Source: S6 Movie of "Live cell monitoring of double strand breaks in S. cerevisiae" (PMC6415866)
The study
The authors use fluorescently tagged repair and checkpoint proteins to follow DNA double-strand breaks (DSBs) in living budding yeast, and ask how several breaks in one nucleus are arranged and what influences this.

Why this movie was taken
It is one of a set of time courses of strain VE290, which has normal RAD52 and carries three cut sites for the HO endonuclease, each on a different chromosome. Galactose switches on HO; filming is 3 h later. Ddc2 (the yeast ATRIP homologue, a checkpoint protein) is tagged with GFP (green) and binds at or near broken DNA ends. The caption does not say whether the GFP is the standard or the monomeric form. Single green panel from spinning disk confocal z-stacks (0.5 µm steps), probably shown as maximum projections. The printed clock appears to be min:s, running 00:00 to 08:10 over 50 frames, so about 10 s per frame. Scale bar 5 µm.

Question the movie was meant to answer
How does the Ddc2-GFP signal marking the breaks behave, in number and position, over several minutes?

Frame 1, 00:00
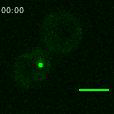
Ddc2 has gathered into one compact focus in this yeast nucleus, which fits a cell 3 h into HO induction with an active damage response. HO can cut three different chromosomes here. From other work, nucleases then resect the broken ends, RPA coats the exposed single-stranded DNA, and Ddc2 brings the kinase Mec1 to it. Mec1 signals through Rad53 to hold the cell before anaphase, giving time for Rad52-dependent repair. Many Ddc2 molecules collect on long single-stranded tracts, so a break stands out against the faint pool in the rest of the cell.

That pool dimly outlines two large, adjoining cell bodies, probably a mother and large bud arrested at G2/M, though two neighbouring cells are possible. The focus, roughly 1 µm across, sits in one body, on the side facing the other; the second has no focus.

Three possible breaks but one focus suggests that the damaged sites have clustered. Alternatively, not every site was cut or is loaded with Ddc2, or separate breaks lie too close to resolve, especially in a probable projection. If the GFP is the standard form, its weak dimerization could also help hold breaks together. The coming minutes will test whether this focus stays single, splits or moves.

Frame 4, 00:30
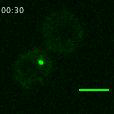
The Ddc2-marked damage stays together as one focus over these 30 s while shifting within the cell, so whatever breaks it contains move as a unit. The focus travels about 0.4 µm toward the adjoining cell body, nearly all of it in the first 10 s, then only jitters by about 0.1 µm, while the cell outlines hold their place. An uneven pace like this is compatible with thermally and ATP-driven chromatin motion, in which a tethered locus makes occasional larger steps and then lingers. In other work, resected breaks explore more of the yeast nucleus than intact loci, helped by checkpoint signalling. The whole nucleus could equally have shifted or turned, perhaps pulled by cytoplasmic microtubules; no nuclear marker is present to separate these.

No second focus appears, and the slight changes in the focus's outline are too small to read as splitting. Clustering remains plausible, but so do a single loaded break and unresolved neighbours.

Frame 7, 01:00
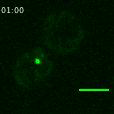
The Ddc2-marked damage makes a second abrupt relocation, and its bright focus again moves as one body. For 20 s the focus barely drifts, by about 0.1 µm or less per 10 s. It then steps about 0.45 µm, roughly half its own width, in the last 10 s, while both cell outlines stay in place. This step runs mostly sideways to the line joining the two cell bodies, unlike the earlier one toward the neighbour. The change of direction argues against a steady pull toward that cell. It fits either chromatin wandering within its tethers or a nucleus rocking as microtubule forces alternate, and with no nuclear marker I can't say which.

A much fainter speck shows at 00:50 and 01:00 about 1.2 µm from the focus, on the side facing the neighbour. That is close enough to lie in the same nucleus, so it could be a second, weakly loaded break, but a cytoplasmic speck or compression around the bright focus could look the same. The main focus stays whole, as a physically held cluster or a single loaded break would. The darker centre now seen in it is pixel-scale and probably a display or compression effect, so I would not read it as breaks arranged in a ring.

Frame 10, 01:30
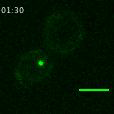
The Ddc2-marked damage keeps wandering as one main body, and the range of its steps now looks more like ordinary confined diffusion than distinct jumps and rests. The focus first moves about 0.25 µm toward the adjoining cell body, lingers within about 0.1 µm, then travels roughly 0.55 µm sideways in the last 10 s. It ends about 0.6 µm from its 01:00 position, near a third of the diameter of a typical yeast nucleus, while the cell outlines stay roughly in place. A random walk sampled every 10 s also gives such a mix of small and large steps. In other work a Ddc2-marked break wandered relative to the spindle pole body with a confinement radius of about 0.8 to 1 µm, so chromatin could supply this range; nuclear movement or turning may add to it [PMC12325611].

The faint speck near the focus, on the neighbour-facing side, is still visible at 01:10 and 01:20 but not at 01:30. A weakly loaded second break that moved out of view or came too close to resolve would do this, as would an unrelated speck or a compression effect. The dark centre is gone, supporting a display effect. A held cluster and a single loaded break remain indistinguishable.

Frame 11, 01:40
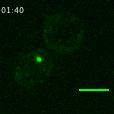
The Ddc2-marked damage makes its largest step so far, about 0.7 µm in 10 s, and again travels as one compact focus. Both cell outlines hold their place, so the movement is inside the cell. Most of the step is sideways to the line joining the two cell bodies, with a smaller part toward the neighbour. It largely undoes the previous 10 s sideways step, leaving the focus only about 0.2 µm from its 01:20 position, though closer to its own cell's edge.

An out-and-back excursion of this kind is what a tethered locus or a rocking nucleus would give, rather than a directed pull. The step is large, but the reported confinement radius of resected breaks, 0.8 to 1 µm relative to the spindle pole body, leaves room for it [PMC12325611]. The same study found that the pole body itself wanders over a similar radius relative to the bud neck, so the nucleus may well be turning or shifting too. Without a nuclear marker the shares cannot be separated.

No second focus is left behind, so any breaks inside it either are held together or share the same nuclear motion, and a single loaded break would look the same.

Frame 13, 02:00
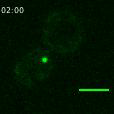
The Ddc2-marked damage now keeps moving one way, a little under 0.5 µm in each 10 s step, for a total of about 0.9 µm. That is nearly half the diameter of a typical yeast nucleus, covered in 20 s with no matching shift of the cell outlines. The path runs diagonally, partly toward the neighbouring cell body and rather more sideways, and leaves the focus close to where the two bodies meet.

Two aligned steps would fit the nucleus sliding or turning. In other work, dynein-driven microtubule sliding can carry the preanaphase spindle into the bud neck of arrested cells lacking Kar9, so such forces exist at this stage if these bodies are mother and bud [PMC6080947]. But the sideways part mostly reverses the step just before, and two aligned steps can occur by chance in a random walk, so this run does not establish a pull.

The focus stays single and compact throughout. If the nucleus is carrying it, though, that says little about how tightly any breaks are held together, because nuclear translation would carry separate breaks along too.

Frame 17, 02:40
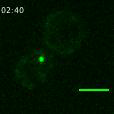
The run toward the neighbouring cell body ends after one more small advance at 02:10, and the Ddc2-marked damage falls back with smaller, changing steps near the junction. Over 40 s the focus takes steps of about 0.2 to 0.4 µm, including a brief reversal around 02:30. It ends roughly 0.5 µm from its 02:00 position, mostly sideways to the line joining the two bodies and slightly back from the neighbour, while the cell outlines hold their place.

The damage has not crossed into the other body, so I see no sign of a sustained pull through a neck. Alternating microtubule forces on the nucleus would give such a stall and partial return, but so would confined chromatin motion, and the earlier two-step run may have been chance.

The focus remains single and compact, with changes in outline no larger than frame-to-frame flicker. If it holds several breaks, nearly three minutes together would fit a stable association, but one loaded break explains the same result.

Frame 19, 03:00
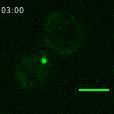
The Ddc2-marked damage stays next to the junction but slides along its own cell's edge rather than toward the neighbouring body. The focus moves only about 0.1 µm in the first 10 s, then nearly 0.4 µm in the next, almost entirely sideways to the line joining the two bodies, while their outlines hold their place. This fits a nucleus held near that edge while it turns or is swung sideways, probably by cytoplasmic microtubules. A step this size also lies within the range already seen here, so confined wandering of the damaged chromatin, added to smaller nuclear movement, would explain it equally well.

The lack of further progress toward the neighbour gives no support for passage through a neck, and no neck is resolved to show whether these are mother and bud. The focus remains single and compact, with no separating part, so these 20 s add persistence but do not reveal how many breaks it contains.

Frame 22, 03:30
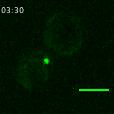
The Ddc2-marked damage remains one body and shifts outward, closer to the rim of its own cell near the junction. The focus first slips back by about 0.2 µm, then moves about 0.45 µm the other way and about 0.15 µm further. The net shift is roughly 0.4 µm, diagonal to the line joining the two bodies, while their outlines stay in place. A reversal followed by one larger step fits confined wandering or a rocking nucleus, and is too small to show a renewed pull toward the neighbour.

The focus now seems to lie within several tenths of a micrometre of the cell edge, although that edge is faint. If so, the nucleus is probably pressed against this part of the cortex, with the damage on the side facing it. In other work, persistent breaks can anchor at the yeast nuclear envelope, but no envelope marker tests that here. The outline flickers without any part separating, so break number remains unresolved.

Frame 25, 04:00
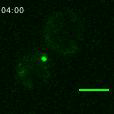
The Ddc2-marked damage retreats from the rim of its cell, so last interval's position there was brief. The focus first drifts back about 0.35 µm over 20 s, away from the neighbouring body. It then turns and steps about 0.55 µm in 10 s, partly toward the neighbour but mostly sideways. The two motions along the line joining the bodies nearly cancel, leaving a net sideways shift of about 0.55 µm while the outlines hold their place.

My suggestion that the nucleus was pressed against that part of the cortex is therefore weaker, at least as a lasting contact. Attachment of the breaks to the nuclear envelope remains untested, because an attached site would also move if the nucleus rocked or turned. Alternating microtubule forces or confined chromatin motion could each produce this reversal.

The focus looks slightly broader at 03:50 but is round again at 04:00, so I don't read this as separation. After four minutes, no second Ddc2 focus has resolved.

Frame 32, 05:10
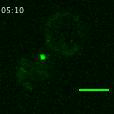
The Ddc2-marked damage swings back and forth along the side of its cell facing the neighbour, still as one body. The focus steps about 0.3 µm one way, reverses by about 0.55 µm, then stays within roughly 0.3 µm from 04:20 to 05:00. In the last 10 s it returns by about 0.5 µm, ending less than 0.4 µm from its 04:00 position, while the cell outlines hold their place.

Nearly all of this runs sideways, with little movement toward or away from the other body, so the damage seems freer in one direction. A nucleus rocking beside that edge under alternating microtubule forces would produce this, as would a break sliding along the nuclear envelope. A handful of steps could also line up by chance, and no nuclear marker separates these.

From 04:20 to 04:40 the focus carries a faint shoulder on the side facing the neighbour, and at 04:50 one on the opposite side; by 05:10 neither is clear. A second break at the edge of a cluster could look like this, but the features are pixel-scale and probably compression around a bright spot, and no second focus separates. Break number stays unresolved after five minutes.

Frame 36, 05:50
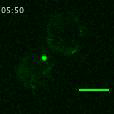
The Ddc2-marked damage keeps swinging along the side of its cell facing the neighbour, with no lasting progress toward it. The focus slides about 0.4 µm over 20 s, moves back by just over 0.3 µm, then forward again by nearly 0.3 µm. It ends some 0.3 µm from its 05:10 position, while the cell outlines hold their place. Most of this again runs sideways, and since 04:00 its spread in that direction has been about three times its spread toward and away from the neighbour, so the preference now looks less like chance. A nucleus rocking beside that edge remains a good guess, though damaged chromatin sliding along the nuclear envelope would look similar.

At 05:30 a faint speck lies roughly 0.7 µm from the focus, on the side facing the neighbour, and is gone 10 s later. It is hardly brighter than specks scattered elsewhere in the cells and may be compression at the edge of the bright focus, so I don't count it as a break leaving the cluster. One Ddc2 focus persists, its break number still unresolved.

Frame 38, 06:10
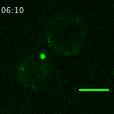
The Ddc2-marked damage makes two small steps, each about 0.2 µm, and remains one focus. Their net shift of roughly 0.35 µm runs almost entirely sideways to the line joining the two bodies, while the cell outlines hold their place. That extends the preference for moving along this side of the cell, though such short steps need no more than confined chromatin motion, and a slowly rocking nucleus would look the same.

A faint patch near the far rim of the same cell is present in both frames and recurs where similar signal has appeared on and off since about 04:00, but it sits about 4 µm from the focus. A typical yeast nucleus is only about 2 µm across, so a second break site is unlikely there; cytoplasmic signal or autofluorescence is more plausible. The focus's uneven interior is again pixel-scale, so break number remains unresolved.

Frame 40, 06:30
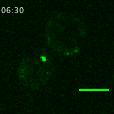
The Ddc2-marked damage turns back along the side of its cell facing the neighbour, in steps of about 0.2 and 0.25 µm, while the cell outlines hold their place. The focus undoes the sideways shift of the previous 20 s and ends within about 0.15 µm of its 05:50 position, with a slight retreat from the other body. The reversal keeps the sideways preference while showing that it is a swing, not steady travel. Rocking of the nucleus or confined chromatin wandering could produce it.

The focus is round at 06:20 but gains a small shoulder on its trailing side at 06:30. A break loosening within a cluster could look like this, as could movement while the z-stack was acquired. With a pixel-scale change in one frame and no gap, I don't count it as separation.

Faint signal recurs near the far rim of this cell, and specks also show at the neighbour's rim, about 4 µm or more from the focus. They are more likely cytoplasmic signal or autofluorescence than breaks from this nucleus.

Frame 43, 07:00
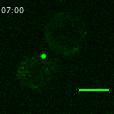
The Ddc2-marked damage makes one step of about 0.5 µm toward the rim of its cell and then settles there, still as a single focus. The step comes in the first 10 s, followed by about 0.15 µm back and the same forward again. Its path is diagonal, with the larger part toward the neighbouring body, so the recent preference for sideways travel is not strict. That weakens the idea of a break confined to sliding along one edge and fits a nucleus rocking in several directions, or confined chromatin wandering.

The shoulder seen at 06:30 is gone by 06:40 and the focus is round again, which supports movement during the z-stack or a display effect over a break loosening.

Faint signal in the neighbour forms a ring around a darker interior, probably cytoplasm surrounding a large vacuole. Specks along that ring come and go, so they still look unlike stable Ddc2 foci at breaks.

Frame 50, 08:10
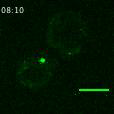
The Ddc2-marked damage stays near the rim until about 07:50, then withdraws into its own cell, still as one focus. From 07:40, steps of about 0.15, 0.25 and 0.5 µm carry it roughly 0.9 µm, mostly straight away from the neighbouring body, while the cell outlines hold their place. This speaks against lasting attachment at the rim or a steady pull toward the neighbour. It fits a nucleus released or drawn back by shifting microtubule forces, or chromatin wandering, or both. Over the eight minutes the two cells have drifted together by about 0.9 µm; measured against them, the damage ends about 1 µm from its start, mostly sideways.

Faint signal surrounds a darker interior in this cell, as it has on and off since the first frames, probably marking a vacuole. If so, it may crowd the nucleus against the neighbour-facing side and favour the sideways movement seen earlier.

Specks recur at the opposite rim from 07:40 to 08:00, most about 3.5 µm or more from the focus, too far for a break in the same typical nucleus. A tiny spot beside the focus in the last frame is pixel-scale. The focus moves extensively without lasting separation or loss, consistent with stably clustered breaks, though a single loaded break remains possible.

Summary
Galactose-induced HO can cut three chromosomes in this cell. From other work, resection exposes single-stranded DNA, RPA coats it, and Ddc2 recruits Mec1, which signals arrest while Rad52-dependent repair proceeds. Here Ddc2 already forms one compact focus at 00:00, in the cell body's half facing its neighbour. The damaged site moves as a unit, in steps that the cell outlines do not share; the two cells only drift slowly together, by about 0.9 µm in all. It makes an out-and-back excursion that ends in a step of about 0.7 µm at 01:40 and a run of about 0.9 µm by 02:00, then stalls and reverses near the junction. From 04:00 to 06:30 it swings mostly sideways there, stays near the rim from about 07:00 to 07:50 and withdraws by 08:10. Measured against the cells, it ends about 1 µm from its start, having reached about 1.8 µm away. It never enters the other body. It stays within about 1 µm of its mean position. In other work a resected break wandered about 0.8 to 1 µm relative to the spindle pole body, and the pole body about as far relative to the bud neck [PMC12325611], so chromatin and nuclear movement could each account for this. No repair or focus loss is visible.

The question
The movie answers clearly how many bright foci there are, and only partly how many breaks and how they are held. One Ddc2 focus persists from 00:00 to 08:10, with no lasting split; 00:00, 01:40, 03:30, 05:50 and 08:10 show it in different places. Companion recordings of this strain resolve two foci about 1.1 µm apart, so a second focus of similar brightness at that distance should have been seen. A much fainter speck 1 to 1.3 µm away, from 00:50 to 01:20, is the best candidate for a second site but is too weak to count. The shoulders at 04:20 to 04:50 and 06:30 and the tiny spot at 08:10 are pixel-scale. Stable clustering of up to three breaks fits; in other work, two breaks on different chromosomes usually gave a single Rad52 focus [PMC7924958]. One loaded break, or neighbours below resolution, would look the same. Motion as a unit does not prove attachment, because a moving nucleus would carry separate breaks too. The GFP form is unknown, so its dimerization could contribute. Clustering had already occurred, if it did, so its formation was not seen.

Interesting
1. The damaged site takes steps of 0.5 to 0.7 µm yet stays near the junction. From 04:00 to 06:30 its spread sideways is about three times that toward and away from the neighbour. Microtubules may rock a nucleus crowded by a vacuole, or the break may slide along the nuclear envelope. The anisotropy is measured; its cause is a guess. Tagged Nup49 and Spc42, a vacuole dye, and nocodazole or dynein loss would test this.

2. The Ddc2 focus persists for eight minutes without obvious dimming, although a saturated display could hide changes. Either Ddc2 binds stably or it exchanges quickly at constant occupancy. Persistence is clear; turnover is unknown. Photobleaching the focus and measuring recovery on unsaturated data would distinguish them.

3. The second body never shows a persistent focus. One arrested nucleus shared by mother and bud would explain this, but so would a neighbouring cell with uncut or unloaded sites. I favour the first only weakly. A bud-neck septin marker and a nuclear marker would decide.

